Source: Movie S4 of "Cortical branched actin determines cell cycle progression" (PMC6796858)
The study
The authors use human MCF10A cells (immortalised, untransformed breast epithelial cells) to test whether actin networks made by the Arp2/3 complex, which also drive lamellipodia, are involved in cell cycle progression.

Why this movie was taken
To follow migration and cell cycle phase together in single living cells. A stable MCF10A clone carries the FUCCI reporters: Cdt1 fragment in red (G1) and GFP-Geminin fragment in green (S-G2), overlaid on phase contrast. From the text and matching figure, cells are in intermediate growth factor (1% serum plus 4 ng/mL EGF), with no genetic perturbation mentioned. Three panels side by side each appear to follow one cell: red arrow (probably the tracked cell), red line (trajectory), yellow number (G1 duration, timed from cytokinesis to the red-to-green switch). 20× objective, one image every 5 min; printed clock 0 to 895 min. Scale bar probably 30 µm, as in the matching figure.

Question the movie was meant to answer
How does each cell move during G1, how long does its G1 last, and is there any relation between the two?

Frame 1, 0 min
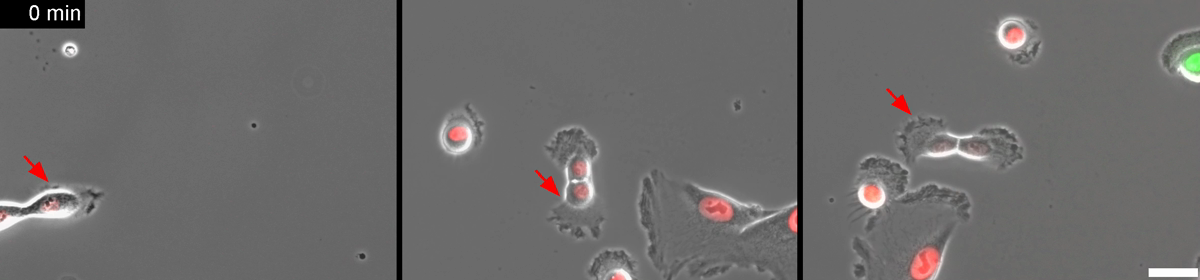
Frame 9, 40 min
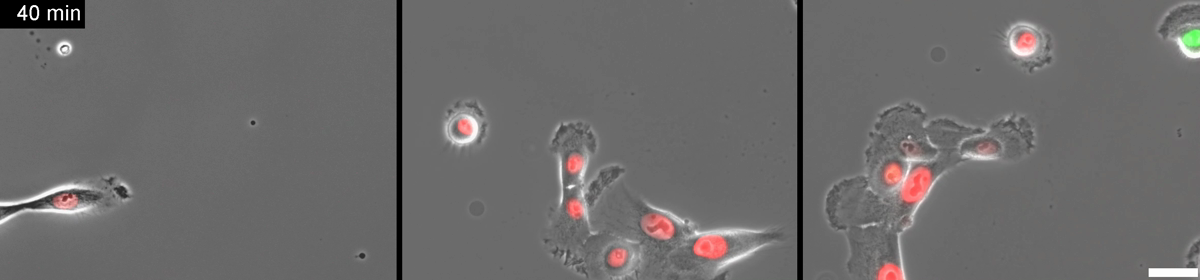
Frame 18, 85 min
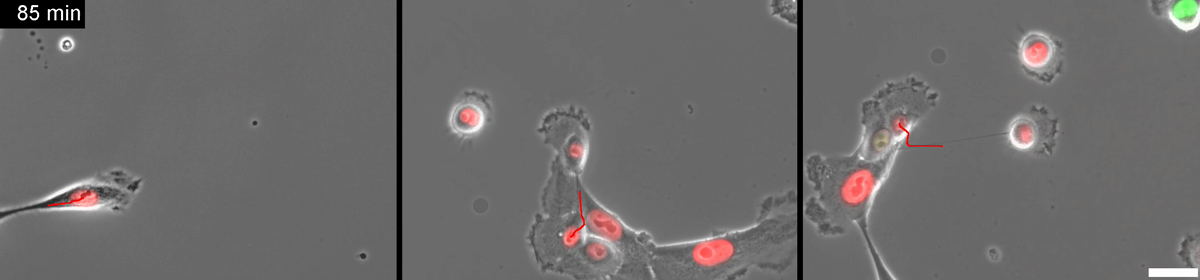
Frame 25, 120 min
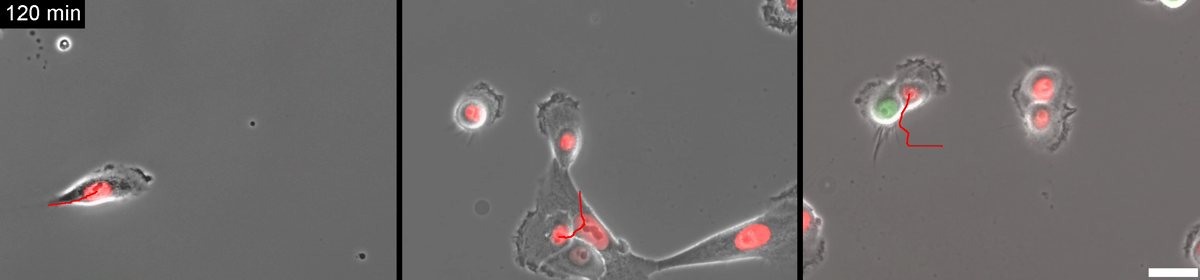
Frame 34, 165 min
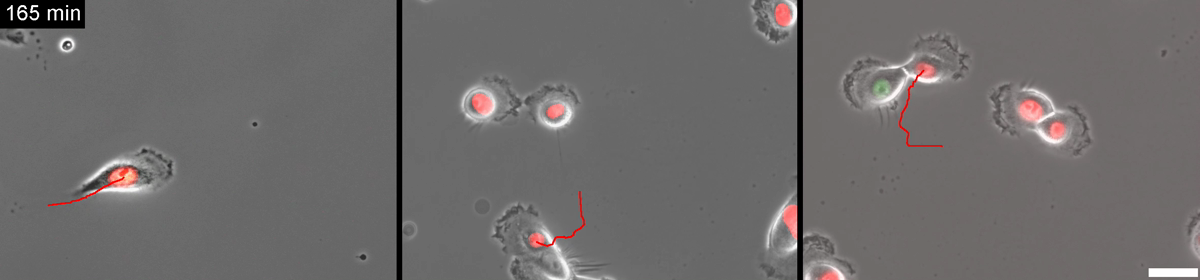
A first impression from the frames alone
Sisters appear to differ by roughly nine to ten hours in leaving G1. The notes left open which cell of the turning pair was the sister. The pair's axis turns modestly between 120 and 175 min, and the lower cell, the sister, becomes the smaller one on the outer side; the reverse would need a much larger rotation. That cell loses Cdt1 by about 280 min, while the marked daughter keeps Cdt1 until about 850 min. Sister G1 lengths are often correlated in other cultured cells, so such divergence in one field suggests that events after birth, such as contact history or stochastic restriction-point commitment, can outweigh inheritance here. The middle sisters also diverge, by roughly 190 min in Cdt1 loss.

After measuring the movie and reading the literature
Twin cells left G1 many hours apart
Two daughters of one breast epithelial cell left the first phase of the cell cycle about 9.6 hours apart, a large but familiar kind of sister-to-sister difference, seen at that size in one pair of the five that could be timed.

First, what could not be tested: why the sisters differ. The movie carries no reporter of p21, CDK2 or DNA damage, holds two usable sister pairs, and both were filmed around cells picked to illustrate short and long G1.

What is seen is solid. From birth the sister lies to the right of the marked daughter, tethered by a fibre until about 85 min. It meets an older red cell and the two turn through about 85 degrees; their nuclei stay at least 27 px apart and the sister's stays the smaller. The older cell remains red, so it is not the early switcher. The sister's Cdt1 is half gone at 260 min; the marked daughter's is intact at 825 min and gone by 845 min. The gap is about 9.6 h. In the middle pair it is about 190 min.

A gap near ten hours therefore occurs in 1 of 5 timed pairs. In the other FUCCI movie 0 of 3 control pairs exceed about two hours, by a different readout and at an unestablished growth-factor dose.

The movie carries a trap. Green appears in steps shared by several cells in a panel, most clearly when a sister that had been dark for two and a half hours turns bright in the frame of the yellow mark. A display change is inferred. Cdt1 loss is the safer clock.

Does the paper's persistence rule hold between sisters? The early sister moved straighter in 2 of 2 pairs: 0.88 v 0.64 and 0.89 v 0.61. Against this, direction autocorrelation at 30 min is reversed in one pair and equal in the other, and some tracks are hand-read. Contact release fares worse: 4 of 7 partings were not followed by Cdt1 loss.

Ordinary variability remains the best account. The paper shows wide G1 scatter at this dose, and the 13.7 h cell lies above its plotted points, so a quicker sister is expected. Barr and colleagues found only moderate sister correlation, with damage marks in one sister in 29% of divisions. Fig. S9 puts S-G2 at 8.5 h or more, so the lack of a seen mitosis does not argue against S-phase entry.

Verdict: a real, correctly traced observation of a known kind, visible but unremarked in Fig. 4c. The useful test is unselected sister pairs from the raw 48 h data, scored by Cdt1 loss at fixed display, against persistence.

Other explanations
1. Sister confused with the older neighbour: under 3%. Against: continuous tracks, 27 px minimum separation, stable nuclear sizes, neighbour stays red.
2. Green display steps create the gap: about 3%. For: steps at frames 49, 107, 164. Against: the gap stands in red, which falls cell by cell.
3. Migration persistence, the paper's own variable, goes with the order: about 40% as a contributor; overlaps with the best explanation. For: early sister straighter in 2 of 2 pairs over equal windows, 0.88 v 0.64 (right, frames 1-50) and 0.89 v 0.61 (middle, frames 1-74). Against: direction autocorrelation at 30 min goes the other way in the right pair (0.78 v 0.85) and is equal in the middle pair (0.88 v 0.88); only longer lags favour the early sister in the right pair (0.71 v 0.64; 0.66 v 0.44), and in the middle pair lag two is nearly equal (0.81 v 0.80). Marked and middle positions are hand-read and interpolated, which smooths tracks; the late cells were chosen for curved tracks; the order 2 of 2 has a 1 in 4 chance. The 0.22 full-G1 figure is not comparable.
4. Parting from a touching cell triggers exit: about 5%. Cdt1 loss follows within about an hour in 3 of 7 partings noted by eye: right sister (frame 46), middle sister (66-70), right marked cell (161-162). It does not in 4 of 7: right marked cell from the older green cell (about 37-39, then some 10 h of G1), middle marked cell (about 57-62, some 4 h), and the red neighbours released by both sisters.
5. The early sister did not really enter S phase: about 8%. Green dim, no mitosis seen. But S-G2 lasts at least about 8.5 h at 1% growth factor (Fig. S9) and the sister is in view for only some 4-5 h after losing Cdt1, so no mitosis is expected.

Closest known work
Nearest: PMC5364389 (passages opened). Sister G1 lengths correlate at R=0.53 (n=62), sister p21 at R=0.81; in 41 of 142 mitoses only one sister has a 53BP1 focus, and such cells have longer G1. Same: sisters can part in G1. Different: no FUCCI pair at limiting growth factor, no motility. What is left as new: one 9.6 h and one 3.2 h example in migrating MCF10A cells, and the straighter track of the early sister in both.
PMC6478688 (passages opened): MDCK siblings are the most alike pairs, yet asymmetric divisions give outliers; whole cycle, not G1.
PMC7018508 (passages opened): sisters usually similar in cycle length; partitioning noise can oppose this.
PMC6299096, PMC9822260 (search openings only): lineage correlations of interdivision time.
PMC6796858 (source, opened): population scatter, no sister pairs.

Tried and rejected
Nearest-object tracker jumped to the touching neighbour at frame 26; replaced by seeded tracking. Identity swap: rejected. Green onset as clock: rejected because of steps. Dimming of the marked nucleus at frames 86-95 as an early exit: rejected, red recovers and no green. Repeated frames: none, smallest inter-frame difference 2.24 against median 3.02. Contact release as a trigger: 3 of 7 for, 4 of 7 against, rejected. A seeming second pair in S1 row 2: rejected, cells come from different round mitotic cells.

